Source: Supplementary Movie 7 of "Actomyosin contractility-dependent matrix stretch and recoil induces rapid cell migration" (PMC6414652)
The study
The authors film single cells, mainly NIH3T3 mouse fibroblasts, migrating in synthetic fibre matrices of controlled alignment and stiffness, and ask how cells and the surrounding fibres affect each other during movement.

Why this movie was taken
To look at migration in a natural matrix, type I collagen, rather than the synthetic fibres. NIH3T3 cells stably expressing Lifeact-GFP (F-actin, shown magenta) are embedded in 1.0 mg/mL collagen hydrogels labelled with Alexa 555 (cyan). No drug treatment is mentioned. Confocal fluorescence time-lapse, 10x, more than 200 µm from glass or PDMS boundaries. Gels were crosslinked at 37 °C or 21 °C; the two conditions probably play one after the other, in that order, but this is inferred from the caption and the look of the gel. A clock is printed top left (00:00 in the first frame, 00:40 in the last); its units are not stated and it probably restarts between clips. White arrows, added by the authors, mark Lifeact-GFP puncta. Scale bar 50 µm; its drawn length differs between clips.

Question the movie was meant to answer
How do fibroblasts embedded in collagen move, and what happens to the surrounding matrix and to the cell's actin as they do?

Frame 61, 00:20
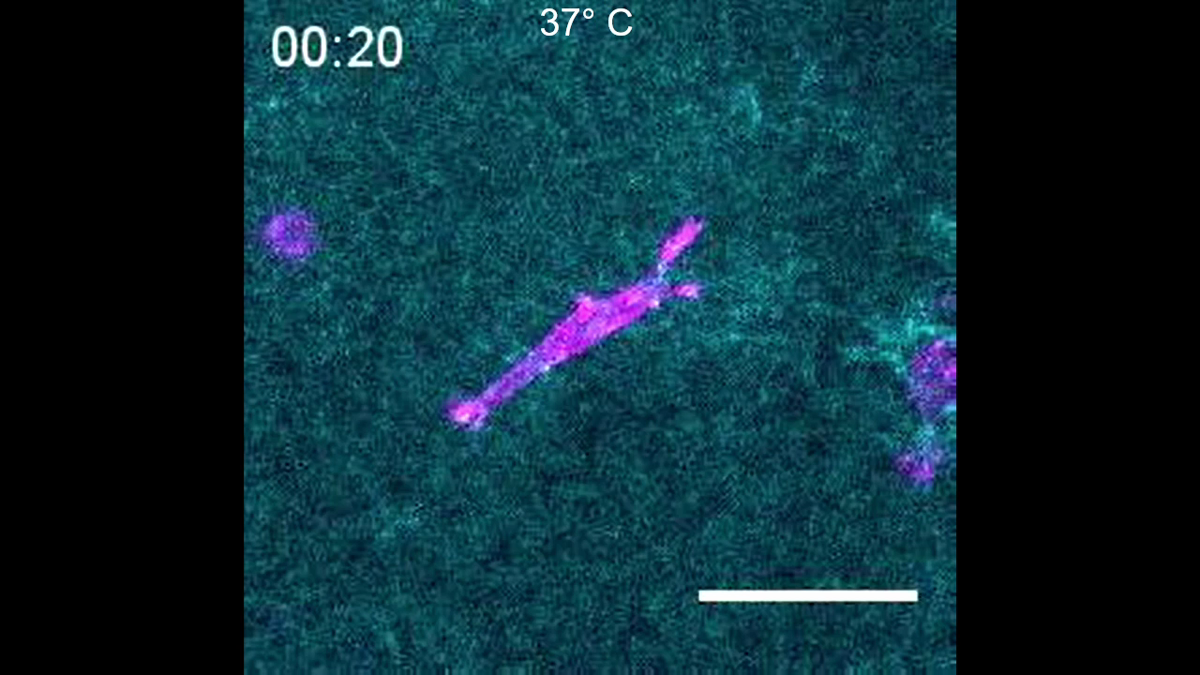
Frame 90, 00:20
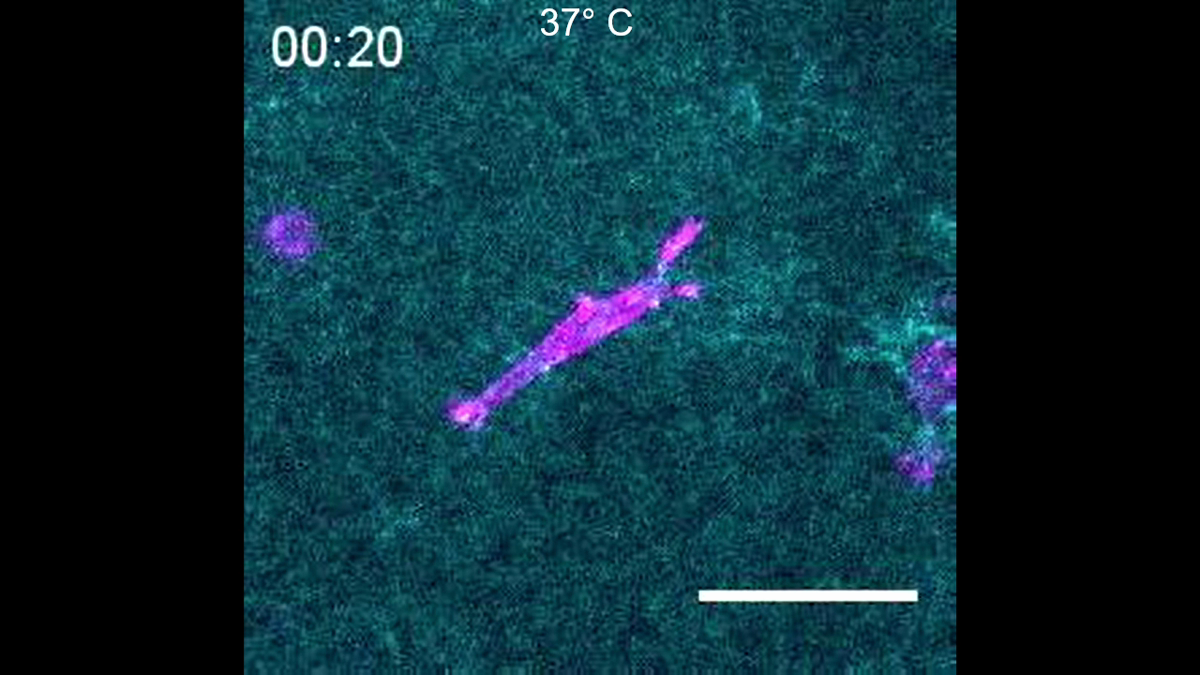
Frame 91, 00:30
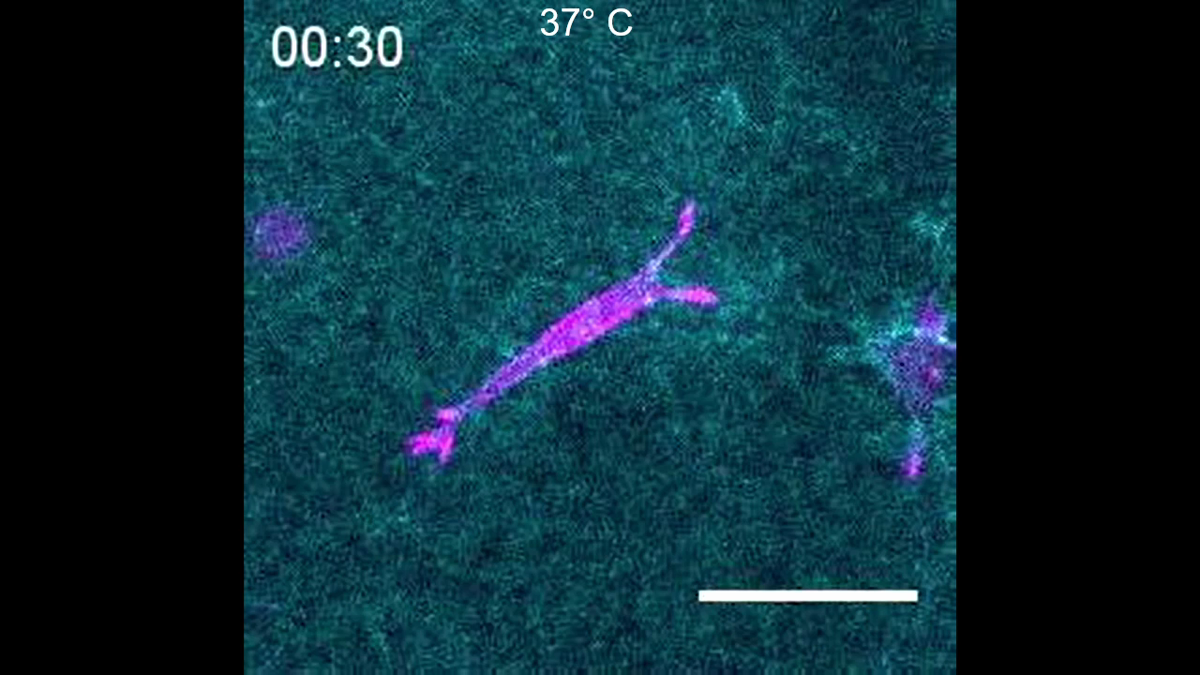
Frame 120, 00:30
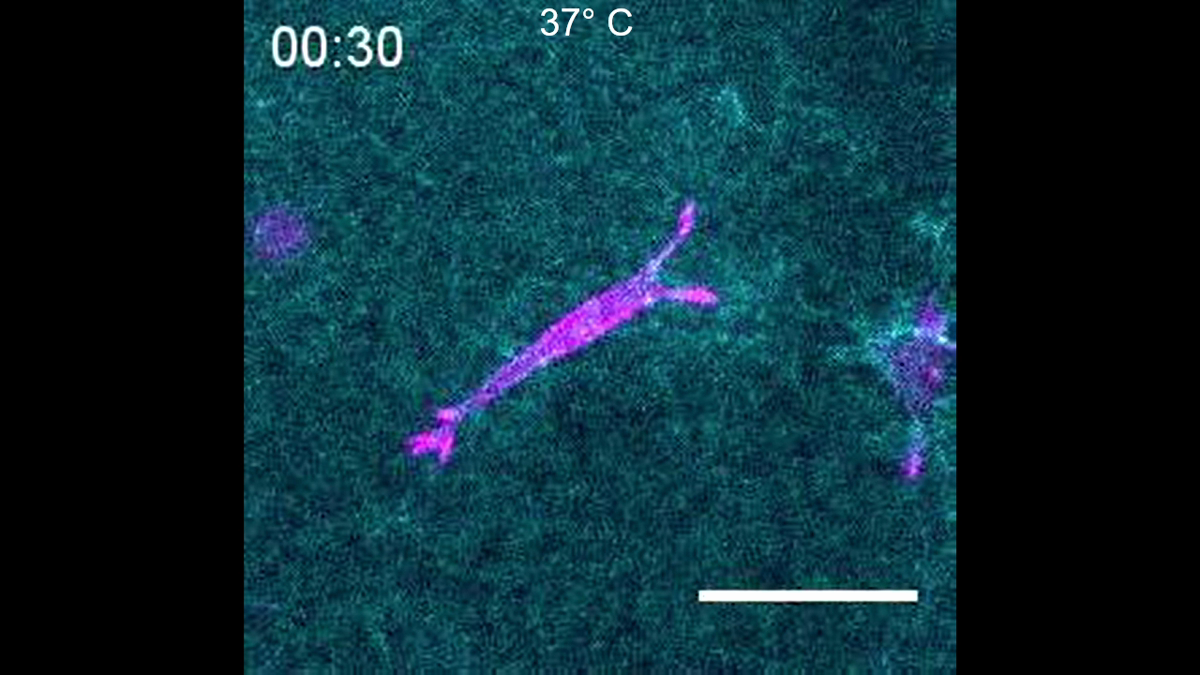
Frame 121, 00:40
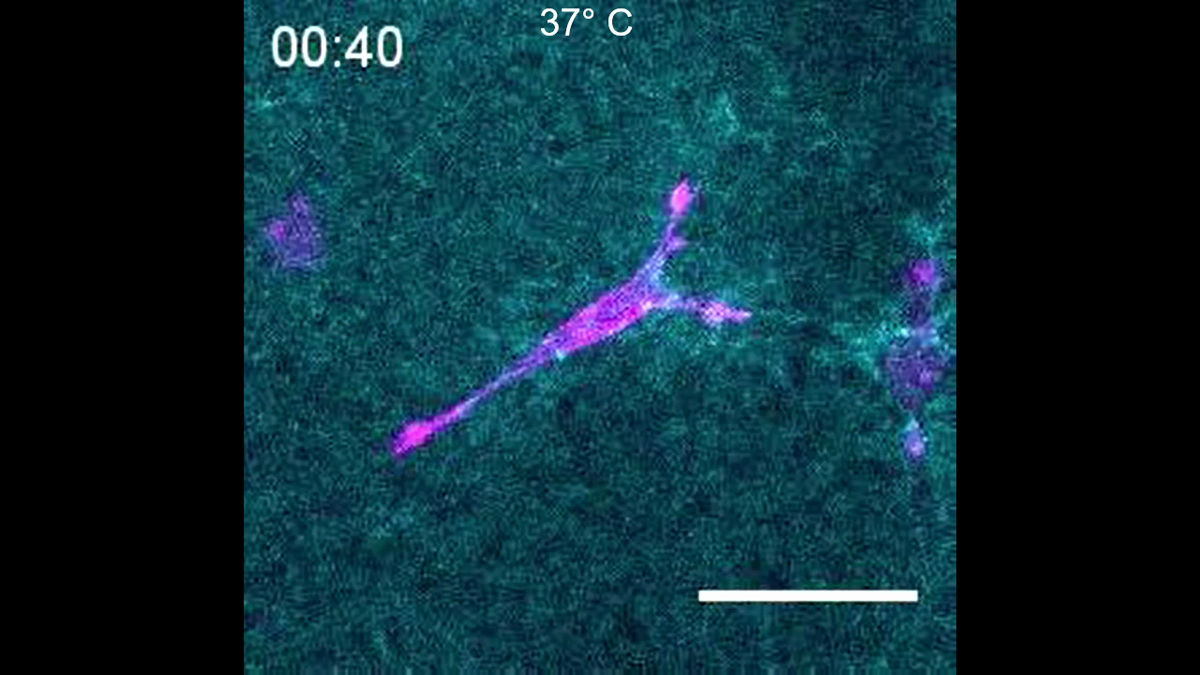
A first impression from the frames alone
The end that becomes the rear was a growing, actin-rich protrusion shortly before it was lost. Seen: at 37 °C the lost pole regrew, split and extended from 00:20 to 00:40. At 21 °C the lost process extended with a bright tip until 00:20, then partly shortened. Collagen beyond each pole moved inward. Inference: front and rear may not be fixed in advance. Competition between grips may decide which end becomes the rear, so a strongly growing end can lose. A slow polarity bias that Lifeact does not report is equally possible.

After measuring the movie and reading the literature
The cell's lost tail had recently been growing
In both fibroblasts filmed in collagen, the arm that snapped off and became the tail had lengthened within the previous half hour, but in one it was already shortening before the snap, and body drift or lopsided shape already hinted which way each cell would go.

What cannot be tested. The movie has no polarity or adhesion marker, no force readout and no cut, so whether competing grips choose the rear is open. It also has only two followed cells and 11 real images, 10 min apart.

What is seen. In 2 of 2 cells the pole later lost had extended beforehand. After removing gel drift of up to 3 µm, the 37 °C tip retracted until 20 min, then advanced about 10 µm, split and lengthened from 41 to 60 µm before release. At 21 °C the pole lengthened from 78 to 94 µm by 20 min, then shortened to 87 µm while the front process lengthened. So only 1 of 2 was extending in the final interval. Rear-tip Lifeact was the brightest tip in 4 of 5 images at 37 °C and 3 of 4 at 21 °C, but in the last 21 °C image a new side protrusion was brighter. Collagen beyond the rear moved inward 1-2 µm per interval during loading, clearly in 4 of 7 intervals, weakly in one, and not in the first two at 37 °C; at 21 °C it sprang back about 4 µm at release. Front-side inward motion was often near noise, and the 37 °C release could not be matched reliably.

What it means. Pulling at both poles followed by failure of one grip fits these two cells. That front and rear were undecided is not supported: 2 of 2 showed earlier asymmetry. The 37 °C soma had drifted about 13 µm towards the eventual front as its tail thinned from 9 to under 4 µm; the 21 °C nucleus sat near the eventual front from the start. Bright Lifeact may be bundles or thickness rather than polymerisation.

Repeats. 0 of 1 testable event: Movie 5 shows a thin, dim rear and bright front before release. Movies 2, 3 and 6 cannot test it.

Already said. The source states that cells with bidirectional extensions recoil in either direction, and Supplementary Fig. 3b plots it with 30 cells per group, after a referee asked. That count is far stronger than two cells. Supplementary Fig. 7 shows only the final two images and Fig. 6c draws extension at the front only. Two-ended protrusion, oscillating backs and protrusion competition are established on 1D lanes, and similar contractions at both ends of NIH3T3 cells in a 3D matrix were later reported.

Verdict. What remains new is a small, real detail in two cells: a pole that had extended 10-15 µm was lost by rupture soon after. The general conclusion is the source paper's. Low interest.

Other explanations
(1) Existing polarity with an oscillating or probing rear, a known state. About 50% as the account of front-rear choice in these two cells; compatible with the mechanics above. For: asymmetry in 2 of 2. Against: no polarity marker; at 21 °C the soma did not drift before release. (2) Rear 'growth' is only passive stretching as the body moves off: under 10%; the tip moved outward after drift correction in 2 of 2 and the 37 °C pole branched. It does explain part of the 37 °C length gain, since the soma moved away. (3) Stage drift or focus: about 10% for the main effect. Drift of about 3 µm inflated raw 37 °C values; about 10 µm remains. Total cell Lifeact was steady before release (1531-1602 and 911-951), against gross loss of focus, but z tilt of a process is not excluded. (4) Bright Lifeact reflects thickness or contractile bundles, not polymerisation: about 50%, not separable here; 'growing' means tip position only.

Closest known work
PMC6414652 (source, opened): nearest for the conclusion; reports either-direction recoil of bidirectional cells; does not describe, in passages read, the lost pole growing, branching or being bright first. PMC11062138 (opened; review of 1D migration): protrusions at both ends, similar forces front and rear, a 'moving state with an oscillating back protrusion', and reversals from protrusion competition, citing Hennig 2020 and Amiri 2023 (not opened). Differs in 1D lanes and no collagen rupture. PMC9395190 (opened): NIH3T3 in cell-derived matrix, contractions of similar size at both ends in migrating and non-migrating cells; laser ablation at the cell back triggers translocation of polarised cells. Close to the proposed cutting test, but ablation induced contraction rather than severing an end. Left as new: two examples in 3D collagen of a pole that extends 10-15 µm, then is lost by rupture 10-20 min later.

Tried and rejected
Raw tip positions (replaced after drift correction). Low-threshold segmentation, with several wrong tips and a wrong first soma. Collagen displacement at 37 °C across release: too few patches, not used as evidence. Automated tip tracking in Movie 2: x extent jumped between images and no scale was found. The 388 frames as time resolution: only 11 images exist. 'The brightest tip is the one lost': fails in the last image before release at 21 °C (86 against 112) and is marginal at 37 °C (121 against 116), a check.

